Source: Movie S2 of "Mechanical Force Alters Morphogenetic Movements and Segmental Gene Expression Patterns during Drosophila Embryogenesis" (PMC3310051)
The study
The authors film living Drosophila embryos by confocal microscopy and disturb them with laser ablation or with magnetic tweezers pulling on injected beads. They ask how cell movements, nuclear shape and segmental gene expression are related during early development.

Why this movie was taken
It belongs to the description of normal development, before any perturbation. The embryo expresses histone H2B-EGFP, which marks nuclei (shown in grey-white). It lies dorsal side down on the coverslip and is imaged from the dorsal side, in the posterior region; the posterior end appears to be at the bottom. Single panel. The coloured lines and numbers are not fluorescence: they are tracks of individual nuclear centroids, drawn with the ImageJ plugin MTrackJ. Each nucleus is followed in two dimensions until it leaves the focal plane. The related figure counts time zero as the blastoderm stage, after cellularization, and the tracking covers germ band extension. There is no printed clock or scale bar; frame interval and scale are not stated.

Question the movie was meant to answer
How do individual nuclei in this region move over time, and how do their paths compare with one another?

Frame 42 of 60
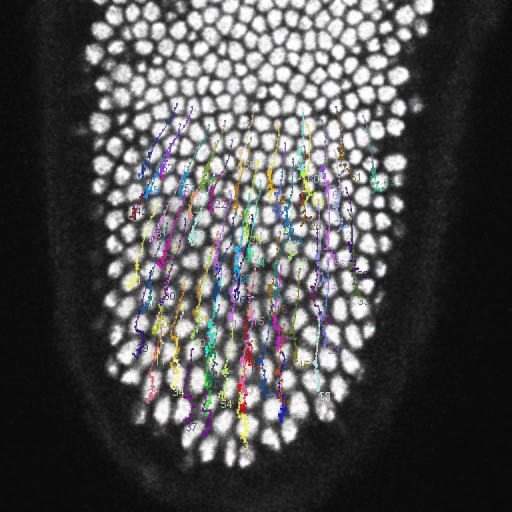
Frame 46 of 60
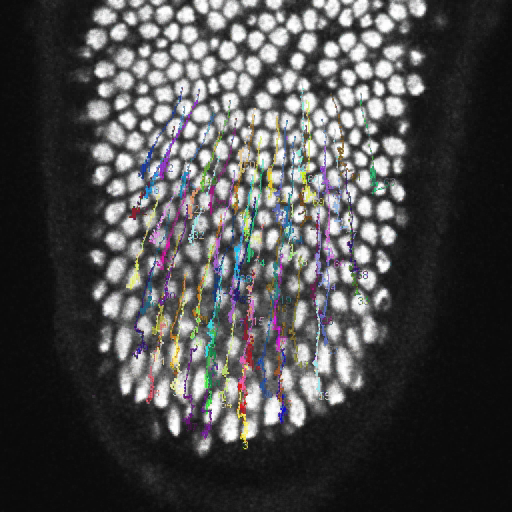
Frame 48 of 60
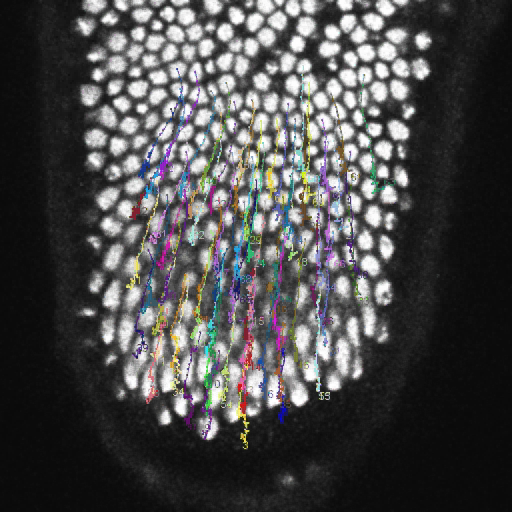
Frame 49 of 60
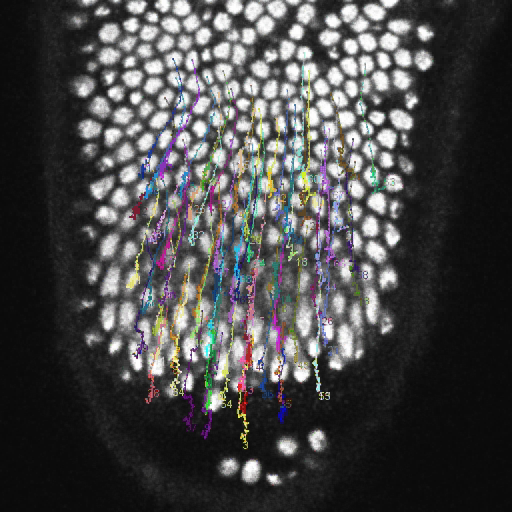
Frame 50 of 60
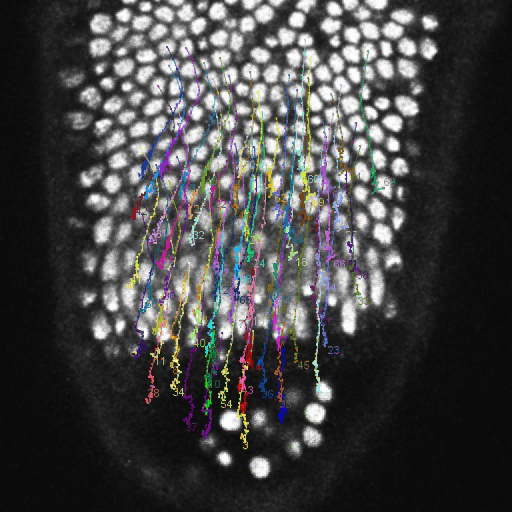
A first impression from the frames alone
The rear of the sheet stalls and stretches just before the burst of dorsal flow. Seen: after steady forward flow, rear nuclei almost stop from about frame 41 to 46 while front nuclei keep advancing. Rear nuclei become long and aligned with the axis. From 48 to 50 the rear becomes the fastest part, and round nuclei, probably pole cells, sweep in behind it. Known: the posterior midgut primordium constricts apically and then invaginates and moves dorsally. Inference: the midgut region may briefly anchor the sheet while it constricts, then release or push it when it starts to move. If so, flow onset has two mechanical stages (hold and stretch, then run) rather than one smooth acceleration. Cells turning around the curved pole would also look slow from above, so the stall needs three-dimensional confirmation.

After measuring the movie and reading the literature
Fly embryo's rear sheet stalls before surging
In one fly embryo, the back end of the dorsal cell layer nearly stops and stretches for about five minutes, while the front keeps moving, before the whole layer surges forward; this fits a known hand-over between early gastrulation movements.

Limits first: this is one embryo in one focal plane, no other movie can repeat the test, and the tests that would identify the cause (depth-corrected tracks, midgut myosin, cuts, midgut mutants) cannot be run here.

The stall is real. By about frames 35-38 the dorsal posterior sheet moves forward together. Then the rear slows first. Over frames 41-44, 18 of 18 rear nuclei advance less than every one of 117 nuclei in the front and middle. Rows at y 380-440 fall from 4.4-4.9 px/frame to about -1, while the front keeps moving near 4-5.5. True reversal is less secure: 11 of 18 rear nuclei slip back and 7 do not, and a similar small backward drift affected the field at frames 21-28. The slowdown spreads forward, reaching half-speed at frame 39 near the pole and 42 in mid-field; the restart at 45-47 is nearly simultaneous. Ahead of the stalled rear the tissue lengthens by about 2-4% per frame, and nuclei at y 350-420 elongate from aspect ratio 1.34 to 1.87. Some elongation preceded the stall, and the rearmost zone stopped lengthening after frame 42.

Overlay, drift, tracking error and static foreshortening do not explain this. Bending of the sheet is a real caveat: a band at y 260-350 dims as if sinking from focus, so some elongation and the backward step (about 1-1.5 um) could be sectioning effects.

The best reading is a sequence of known movements. The earlier flow accompanies contraction at the front, matching the dorsal contraction or sink. The stall fits the interval when furrow folding stretches posterior endoderm ventrally and the midgut primordium starts constricting. The surge, with probable pole cells behind, is the germband moving dorsally. The timing match is inference. The first reader's staged onset is supported; 'anchor then release' is untested, and no release is seen.

The paper calls the tracks coordinated with minimal spread. Its Fig S1B carries an unremarked shoulder near 38-43 min, the averaged trace of this event; the front/rear difference is not reported in what I viewed. Fig S2 (nuclear shape) was not opened. Literature searches found the ingredients; the nearest is PMC5264015, and what is left as new is only the dorsal sheet's regional stall. I rate it a modest, probably ordinary new view of a known transition.

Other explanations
1. Midgut region holds and then releases the sheet (first reader), about 30%; overlaps the best explanation as its mechanical detail. For: slowing from rear to front, AP stretch. Against: no release or recoil is seen, midgut not in view. Test needed: cuts before and after the stall, midgut mutants; cannot be run here.

2. Forward pull simply ends (dorsal contraction stops) with no hold at the pole, about 20%. For: front contraction ends at f44-45. Against: the front keeps moving at 4-5 while the rear stops, and the tissue between lengthens.

3. Sheet tilting or moving in z through a fixed plane, about 15% for a material contribution. For: nuclei at y 260-350 dim from 204 (f34) to 163 (f46) while the y 350-420 nuclei stay bright; oblique sections of tilted nuclei could exaggerate elongation and produce the small backward step (about 1-1.5 um). Against: it hardly explains losing about 5 px/frame for several frames.

4. Posterior dorsal fold starting, about 15% contribution. For: the same dim band; folds form just before GBE. Against: no sharp groove visible.

5. Static foreshortening at the curved pole, about 5%. Against: at the same fixed image positions nuclei moved at 4-5 px/frame a few frames earlier and about zero or backward later.

6. Overlay, drift or tracking artefact, below 2%.

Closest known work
Nearest: PMC5264015 (opened, passages). Ventral furrow folding first stretches posterior endoderm ventrally and shifts pole cells; GBE compresses it about 8 min later. Same: a temporary pull away from the dorsal side before dorsal movement. Left as new: the response of the dorsal sheet ahead of the endoderm, i.e. the stall and its forward spread, in one embryo.

PMC4636290 (opened, passages): midgut constriction before GBE; AP elongation gradient highest posteriorly and spreading forward, lost in Kr;tsl embryos; dorsal contraction earlier than GBE. Differs: germband cells, after GBE onset.

PMC5843464 (opened, passages): three successive flow patterns (dorsal sink, furrow, germband). Same: staged flow. Differs: the passages read do not describe a posterior dorsal stall.

PMC4846315 (opened, passages): dorsal cells stretch along DV in mid-embryo during furrow internalization; different axis.

PMC7054018 and PMC13060839, opened, passages: midgut review, and a GBE model with posterior boundary speed 8 um/min; the stall is not in the passages read.

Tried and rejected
Static track overlay biasing motion to zero: rejected by masked correlation, and synthetic shifts were recovered. Static foreshortening: rejected by the change at fixed positions. Embryo drift: no consistent halo drift, and drift would move the front too. One-sided effect: left and right agree. New nuclei entering from the pole and mimicking arrest: the count behind y=340 falls from 57 to 41 over f30-45 and the rear edge does not refill. A robust reversal of the rear was narrowed to 'stall, with 11 of 18 nuclei slipping back'. Correlation after about f49 is too weak to use (median score 0.5-0.6).

